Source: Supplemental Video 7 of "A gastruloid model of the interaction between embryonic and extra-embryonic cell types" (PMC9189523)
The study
The authors grow gastruloids, aggregates of mouse embryonic stem cells (mESCs), and compare them with mixed aggregates of mESCs and extraembryonic endoderm (XEN) cells.

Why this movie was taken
It is one of three movies of gastruloids made only from Sox1-GFP mESCs (200 cells seeded, no XEN cells), the comparison for similar movies of mixed aggregates. The WNT pathway activator CHIR99021 was given from 48 to 72 h after seeding. Green is the Sox1-GFP reporter, marking expression of the neural progenitor marker SOX1; the grey image appears to be transmitted light (not stated). Single panel, live epifluorescence imaging, probably a single z-plane. One frame every 40 min for 24 h, from 72 to 96 h after seeding (37 frames). No clock or scale bar is visible in the frames supplied.

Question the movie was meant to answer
Where and when is Sox1-GFP seen in a gastruloid over this day, how are the positive cells arranged, and how does the aggregate's shape change, if at all?

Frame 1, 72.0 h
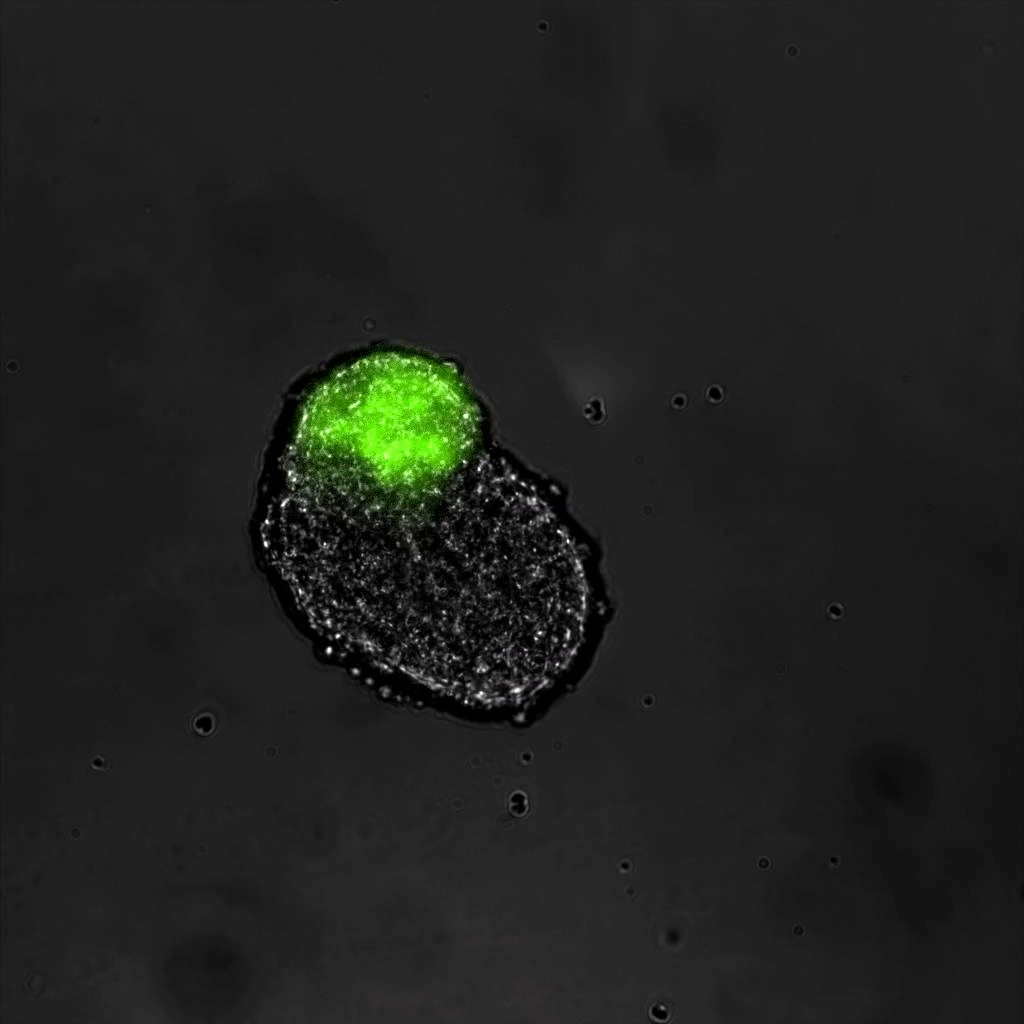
A gastruloid starts as a ball of mouse embryonic stem cells which, with no embryo around it and here no XEN cells, can break symmetry and sort into regions of different fate. In other work, a WNT pulse drives many cells toward a Brachyury-expressing, primitive-streak-like state that gathers at one pole and leads elongation, while cells that escape that route can become neural. SOX1 marks neural progenitors, so GFP here reports cells whose Sox1 locus is, or recently was, active; GFP persists, so it can lag behind any shutdown. The movie tests where such cells lie, and whether the aggregate reshapes, in the day after CHIR99021 is withdrawn.

At the end of the pulse this gastruloid is already asymmetric. Sox1-GFP cells occupy one smaller, rounded end as a coherent domain, brightest toward its inner side, while the larger remainder shows almost no signal. A notch on one flank lies near the boundary, suggesting that the two populations may already differ in adhesion or tension, though a fusion of two aggregates could look similar. The boundary's soft edge may be partly out-of-focus light. Neural commitment probably began before or during the pulse, in cells that responded weakly to WNT; the GFP-negative cells' identity is unmarked, so calling them mesodermal would be a guess.

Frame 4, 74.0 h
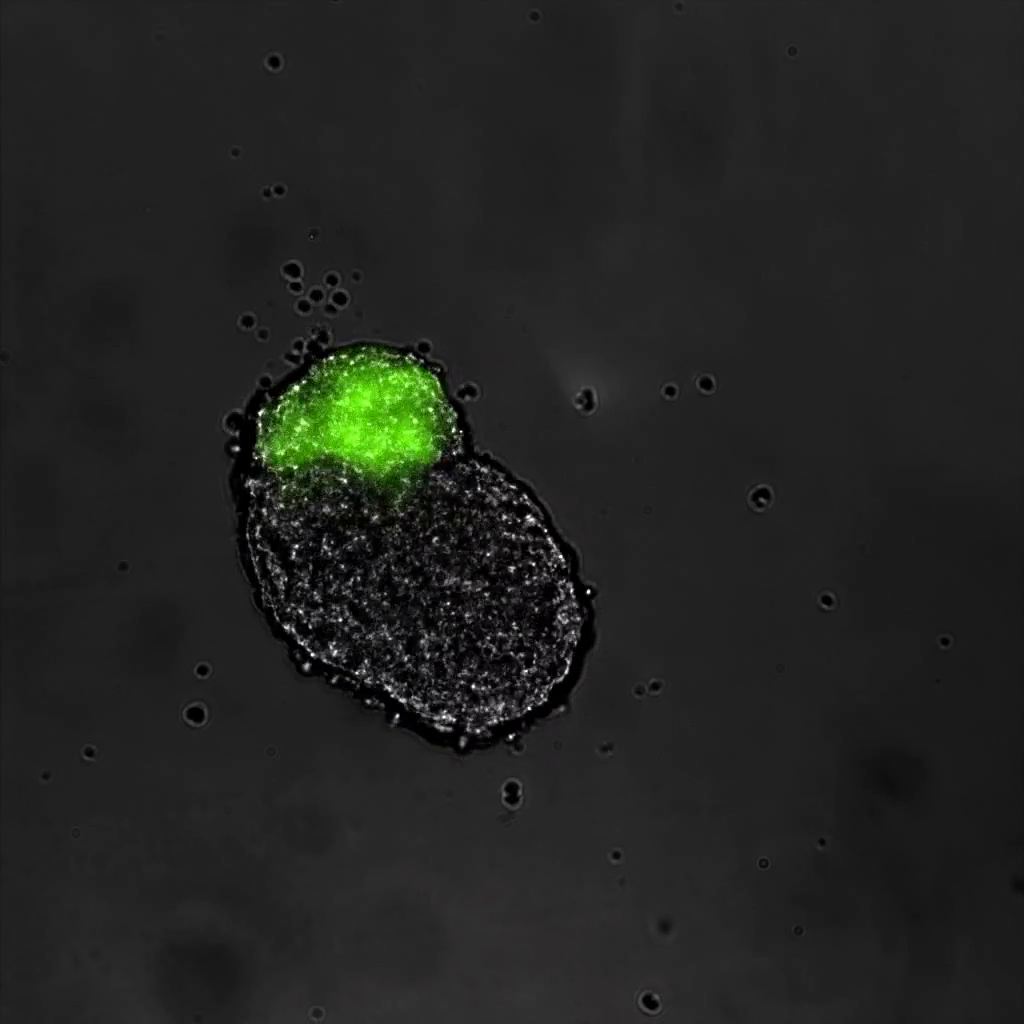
The Sox1-GFP cells stay together as one domain at the same end, so the polarity holds in the first two hours after the pulse, with no new GFP centre in the remainder. The domain now reaches more strongly across to the flank opposite the notch, while its brightest core is less intense. Rearrangement of cells already expressing GFP, or a slight roll of the gastruloid, explains this more easily than new neural commitment, because GFP takes time to accumulate. A GFP-positive wedge still enters the negative tissue, so sorting is incomplete.

The gastruloid also appears to be losing cells: round, GFP-negative bodies progressively collect against and beyond the Sox1-GFP end. They are probably dying or extruded cells, which gastruloids commonly shed, though some could have drifted there, and nothing marks their origin. The negative region lengthens only slightly, and the notch persists, so there is not yet clear axial elongation.

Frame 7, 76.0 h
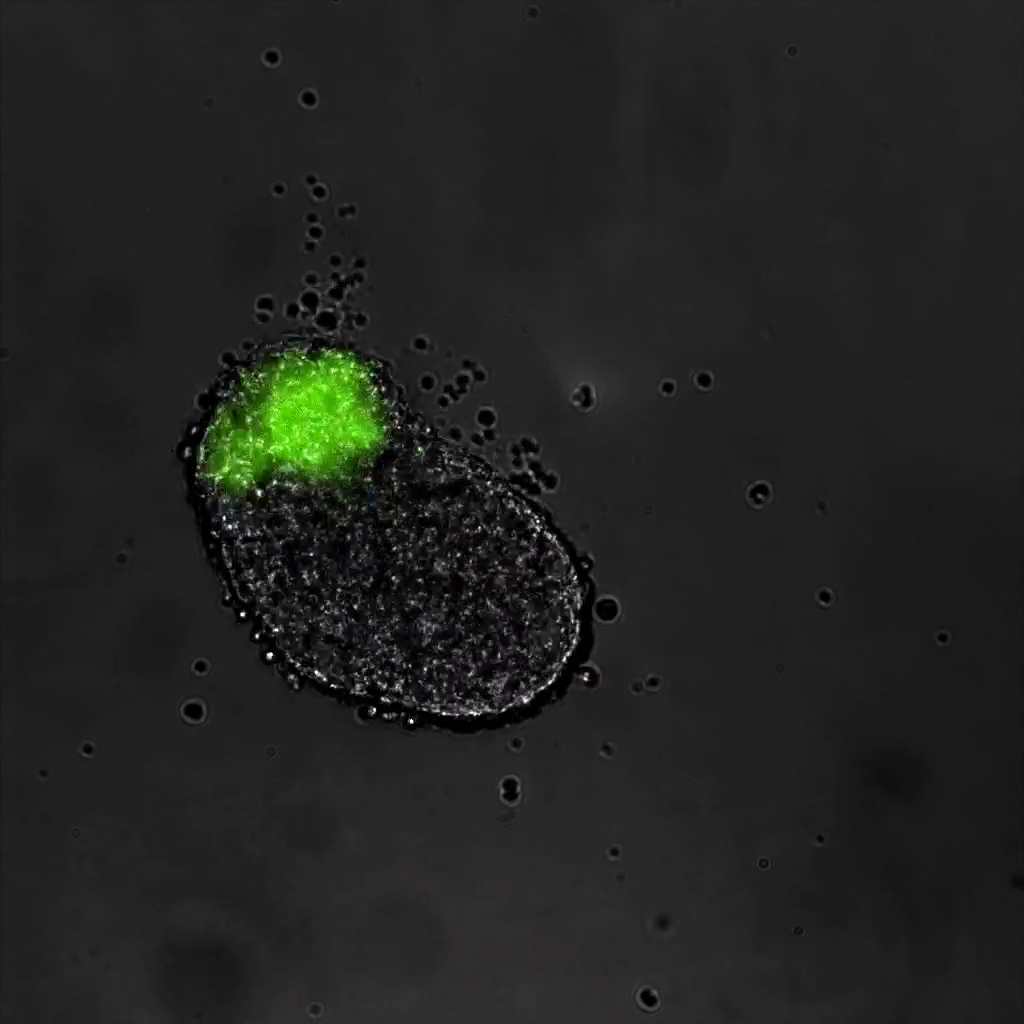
The gastruloid is rounding its outline into one smoother ovoid while the Sox1-GFP cells stay together at one end. The notch shallows steadily until only a slight concavity remains, as expected if surface tension and adhesion pull the two lobes into a common contour. That means the neural domain is not pinching off. The whole body also turns relative to the stationary debris, and its sharp edge is lost along the notch flank and GFP-bearing tip, so rolling could explain part of the smoothing and the slight apparent lengthening.

The GFP-positive wedge largely withdraws, leaving a cleaner border, which fits continued sorting but could also reflect the changed view. A thin GFP-negative margin now shows around the tip and notch flank, and no new Sox1-GFP centre appears.

Round bodies now also gather along the GFP-negative flank, so the earlier association of shedding with the Sox1-GFP end was too narrow; their source remains unmarked.

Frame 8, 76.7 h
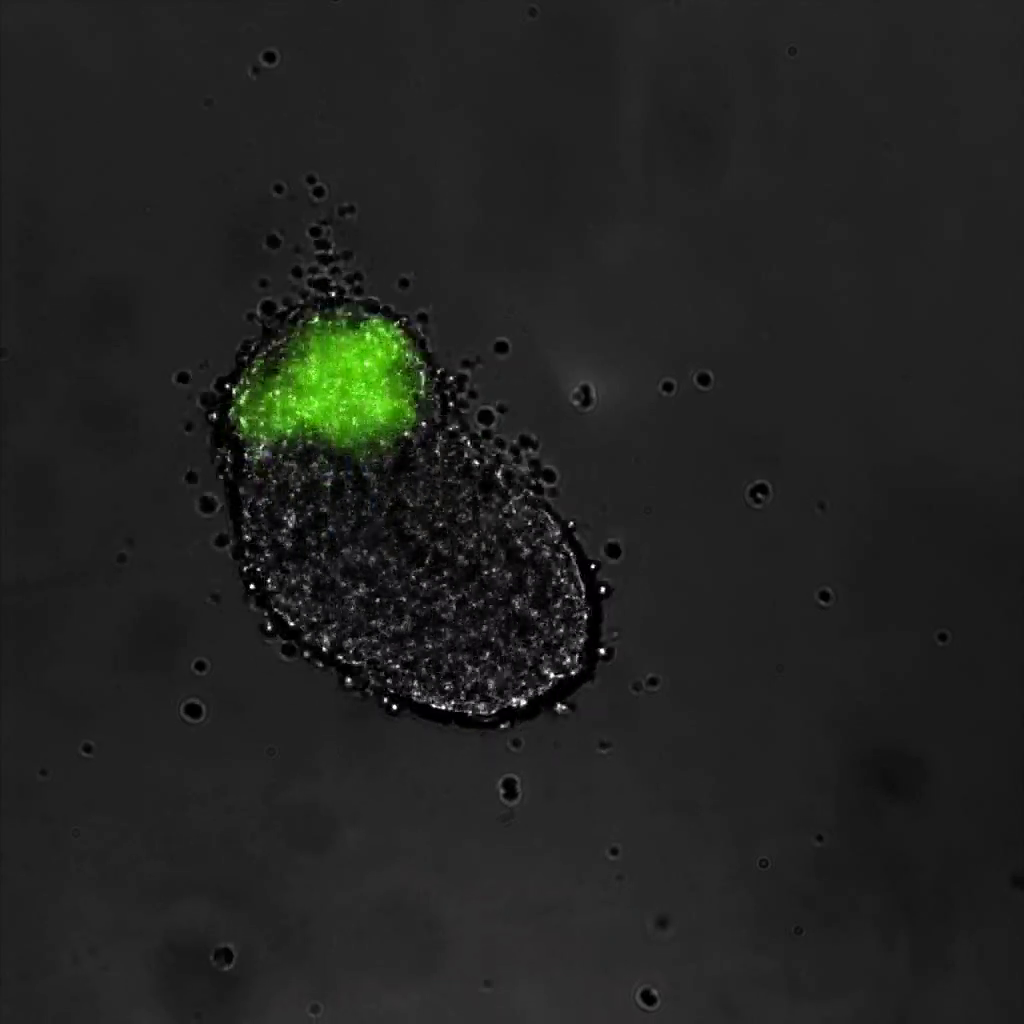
The gastruloid swings its Sox1-GFP end toward the notch flank and outward, while the far end of the GFP-negative region stays nearly in place. Distant debris does not move, so the gastruloid itself is pivoting or rolling, or its neural end is extending. Its overall length changes little, which favours rotation over axial elongation.

The Sox1-GFP end now looks like a narrower, rounded lobe on a broader body, and the notch flank is again indented. This weakens my earlier reading of steady rounding into an ovoid: much of that smoothing was probably a changing view, although active reshaping could contribute.

The Sox1-GFP cells remain one compact domain, with the dimmer flank portion now closer in brightness to the core. Sharper focus on this lobe's edge makes that poor evidence for rising Sox1 expression. The border stays fairly clean and no second GFP centre appears, so the neural territory keeps its identity and cohesion through the movement. Round bodies now lie free beside the flank the lobe moved away from, perhaps left behind.

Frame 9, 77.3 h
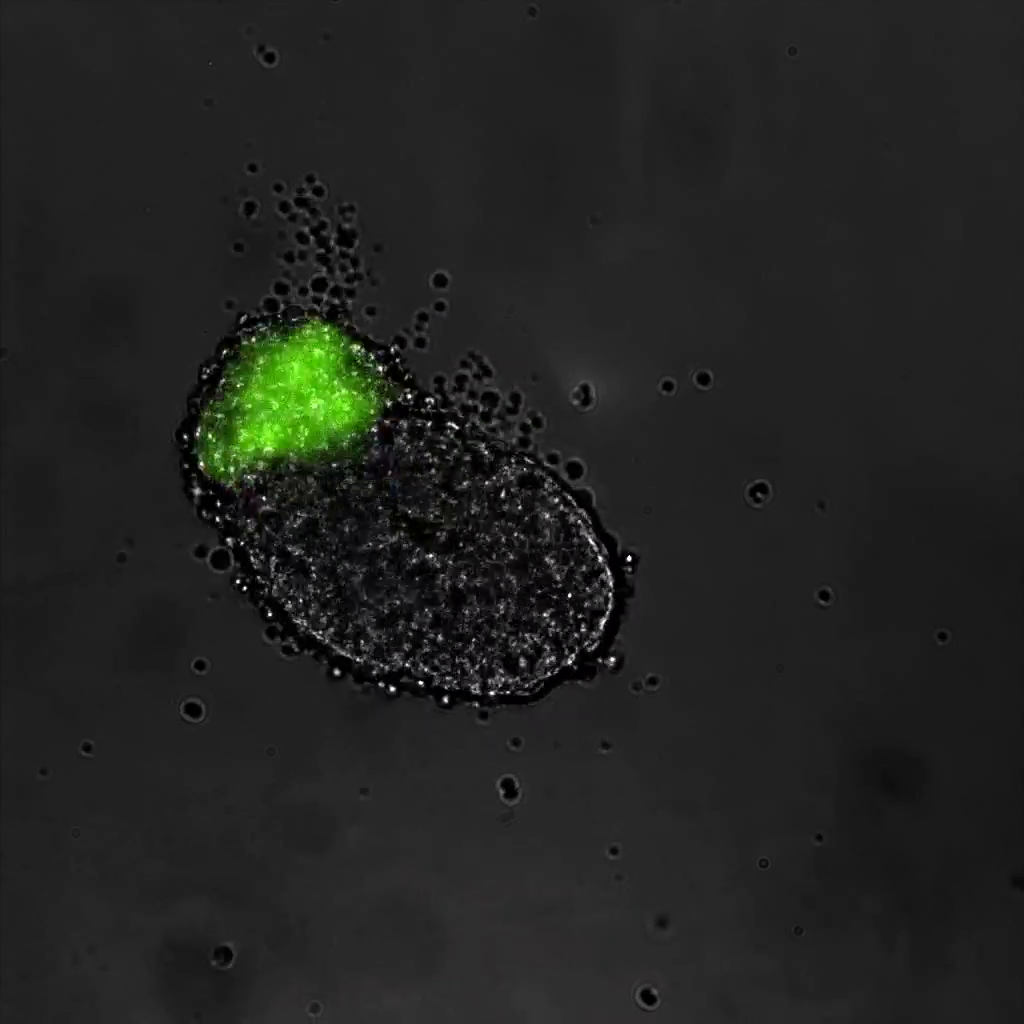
The gastruloid swings back, reversing the turn it made at 76.7 h and carrying its Sox1-GFP domain with it. The neural end moves away from the notch flank, while the far end of the GFP-negative body moves toward that flank. The axis turns by roughly 15 degrees, the GFP border turns with it, and length hardly changes. A movement that undoes itself within 40 minutes is better explained by rocking of a loosely held aggregate than by extension of the neural end. Uneven drag, weak contact with the well or medium flow could drive it; the frames do not show which.

The Sox1-GFP cells still fill one end lobe as a cohesive, fairly even domain, edged by a GFP-negative margin at the tip. A shallow waist on both flanks now lies near the border, which fits a tension or adhesion difference between the two populations, though a changed view could exaggerate it.

Round bodies stay behind beside the notch as the lobe's flank departs, so many are loose rather than attached. More appear beyond the neural tip, through new shedding or uncovering.

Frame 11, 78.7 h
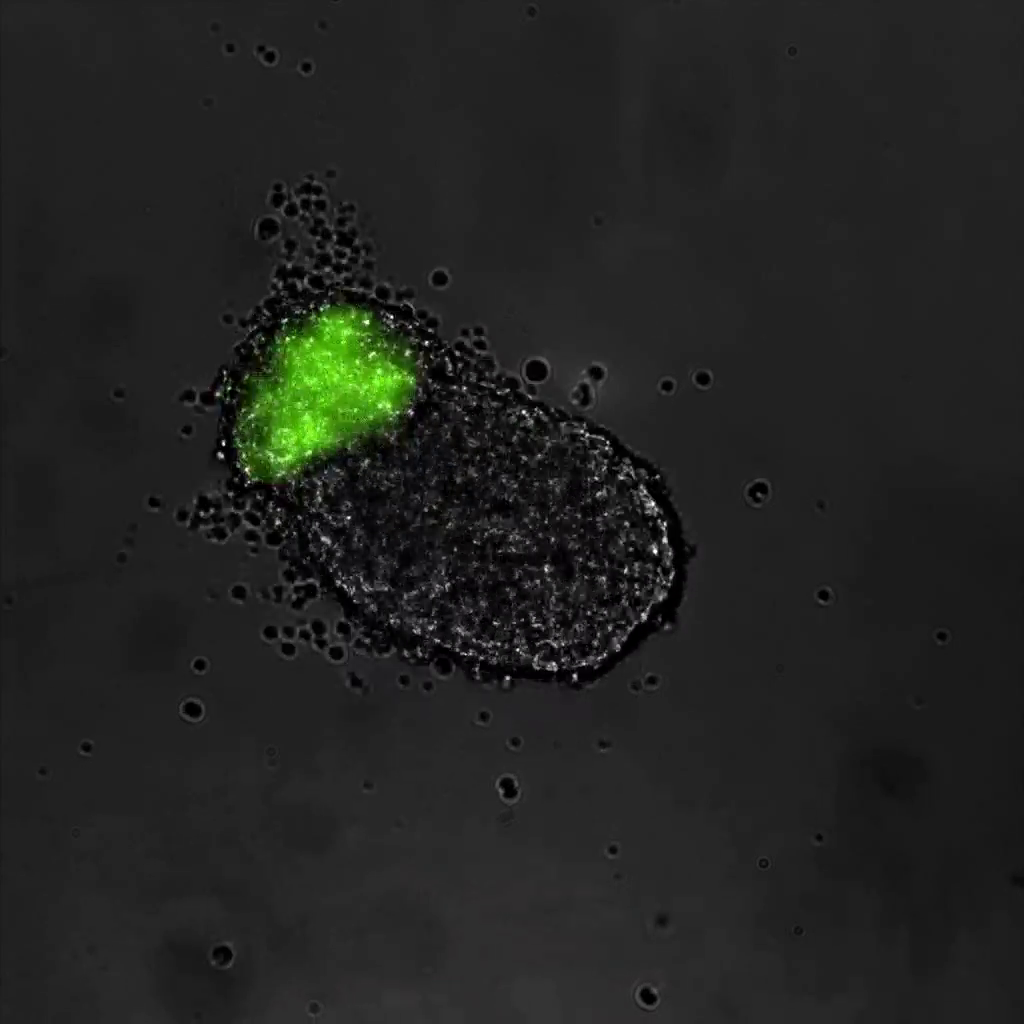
The gastruloid now mostly shifts as a body instead of swinging. Its GFP-negative end moves first, with a small further turn in the same direction, and the neural end then follows, so the whole aggregate ends up displaced toward the notch flank and its GFP-negative pole. It gains only a few percent in length here, but it is now about 20% longer than at 72.0 h with almost the same width. That gain has built up through turns in opposite directions, so real growth and early elongation explain it better than a changed view alone.

The departing flank leaves round bodies in a band roughly where its edge had been, while it advances over others on the notch side. This strengthens the view that many are loose, probably shed or dying cells resting nearby, so their positions partly record the gastruloid's movement.

The Sox1-GFP cells stay together, with a straight, clean border and no second centre. The GFP-negative margin around the tip looks broader; it could be non-neural or dying cells, or an effect of tilt. Little brightness change suggests stable reporter expression over this interval. The waist stays shallow and uneven, so pinching off is not evident.

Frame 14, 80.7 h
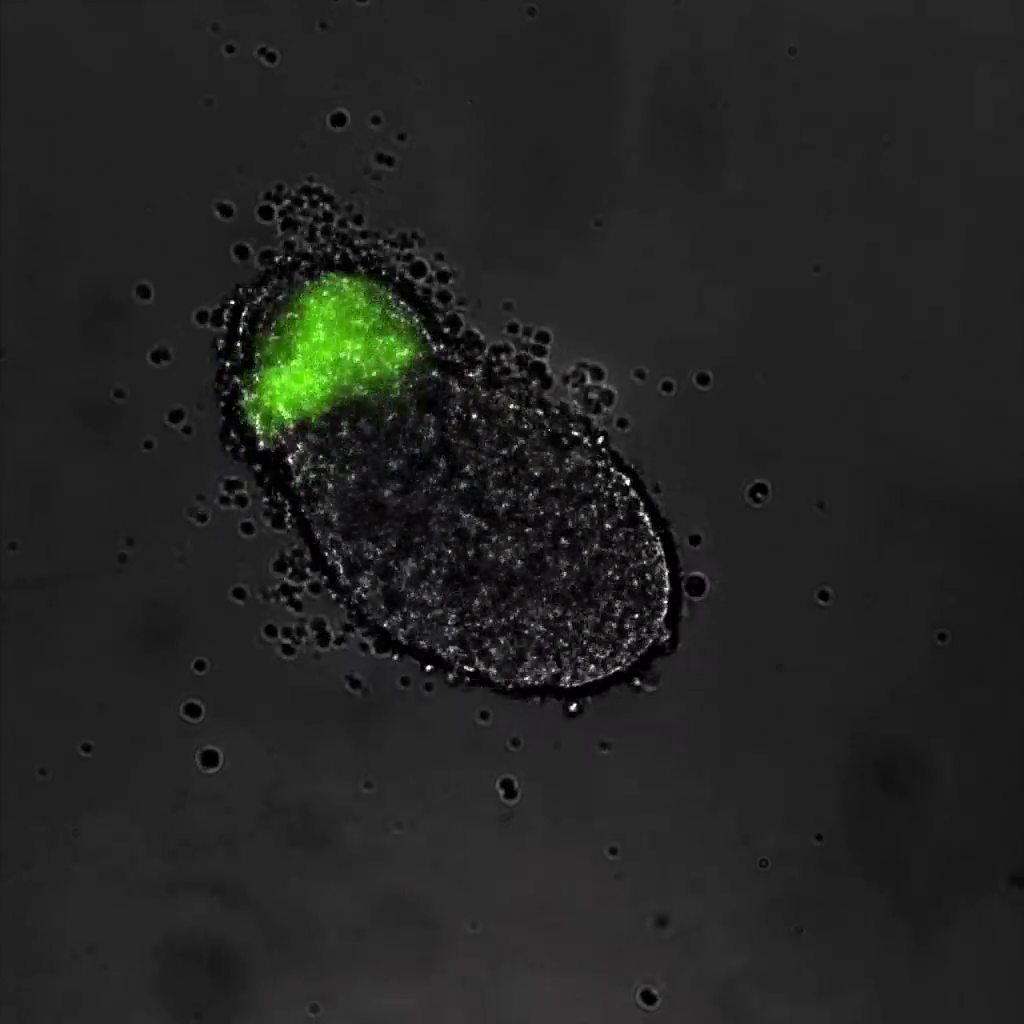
The gastruloid turns back the other way, modestly at first and faster towards the end. The Sox1-GFP end advances outward as the opposite pole swings the other way, tilting the axis by about 10 degrees. Its length grows by about 10% while its width hardly changes. The projected area rises by a similar amount, so the tissue seems to be growing and the growth is going into length. Tilt could add to this but would not easily enlarge the whole outline.

The Sox1-GFP cells remain confined to one end and do not share in the growth: the visible domain shrinks slightly and its total signal falls by roughly 15%. Cells turning out of the focal section, dilution of GFP or lower reporter output could each do this. Their border is no longer straight: it bows inward, with the brightest cells in an arm along the flank opposite the notch. Neighbouring GFP-negative tissue may be pressing into it, or tilt may be exposing a different section. The unlabelled margin outside them is now a clearer rim, so non-neural or dying cells may partly cover this end.

Round bodies accumulate along the notch flank, and others appear in previously empty medium. Uncovering cannot explain those distant ones, which favours continued shedding, although some bodies also vanish, so drift contributes.

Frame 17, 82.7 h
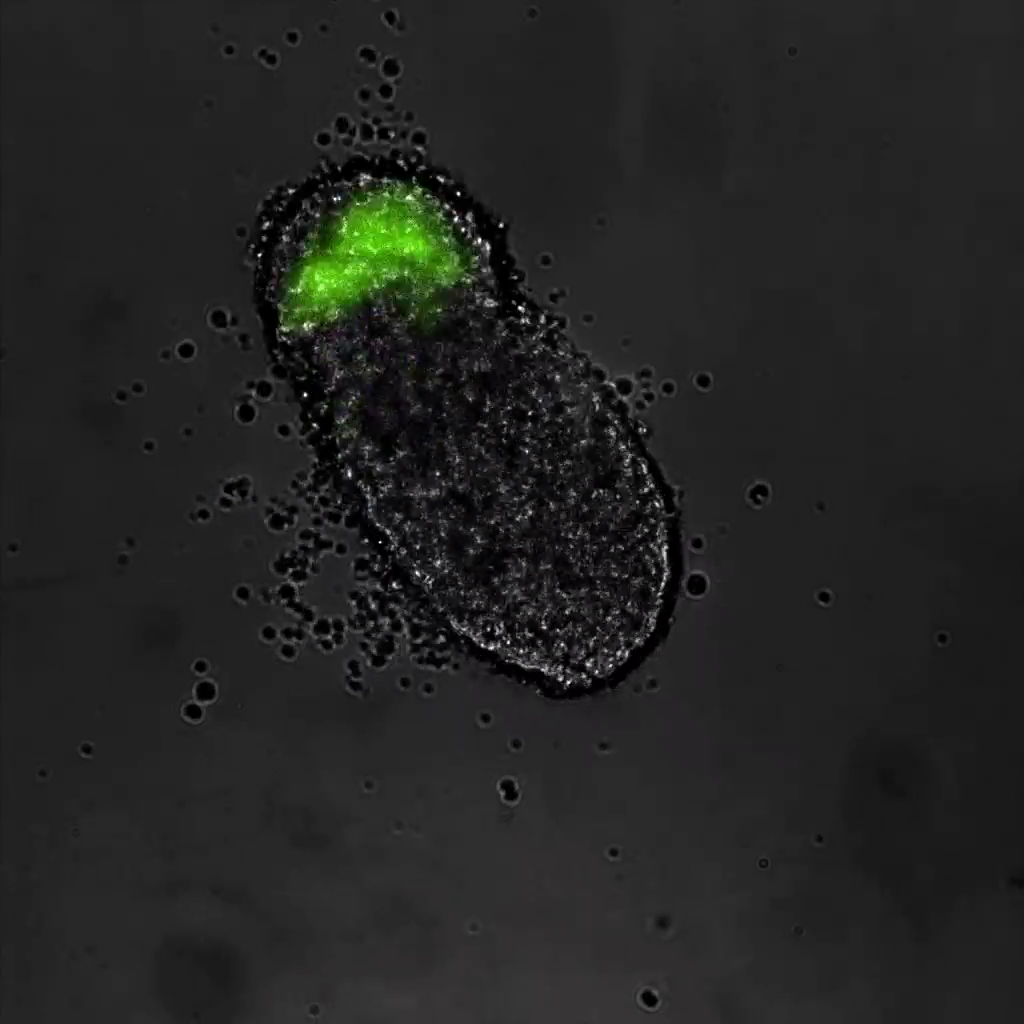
The gastruloid rocks rather than turning steadily: its Sox1-GFP end first drifts slightly back, then swings sharply toward the notch flank in the last 40 minutes, tilting the axis by about 20 degrees. Such a jump suggests a weak contact giving way or a push from the medium rather than tissue growth. The moving lobe sweeps away or covers the round bodies ahead of it and leaves a band behind the opposite flank, as expected if most are loose.

The aggregate is about 7% longer than at 80.7 h, already partly so before the swing, and it has not become narrower. It is now roughly twice as long as wide. Lengthening that persists across orientations strengthens the case for early elongation, and the unchanged width means that added tissue, not narrowing alone, feeds it.

The Sox1-GFP cells remain at one end, now as a crescent cupping GFP-negative tissue, with a dim extension on the notch side. Their total signal drops by a further 15 to 20%, beginning before the swing, so turning is not the only cause; reduced reporter output, dilution or deeper position of the cells are possible. The concave border has persisted since 80.7 h, so it may be real three-dimensional interlocking of the two populations; no second centre forms.

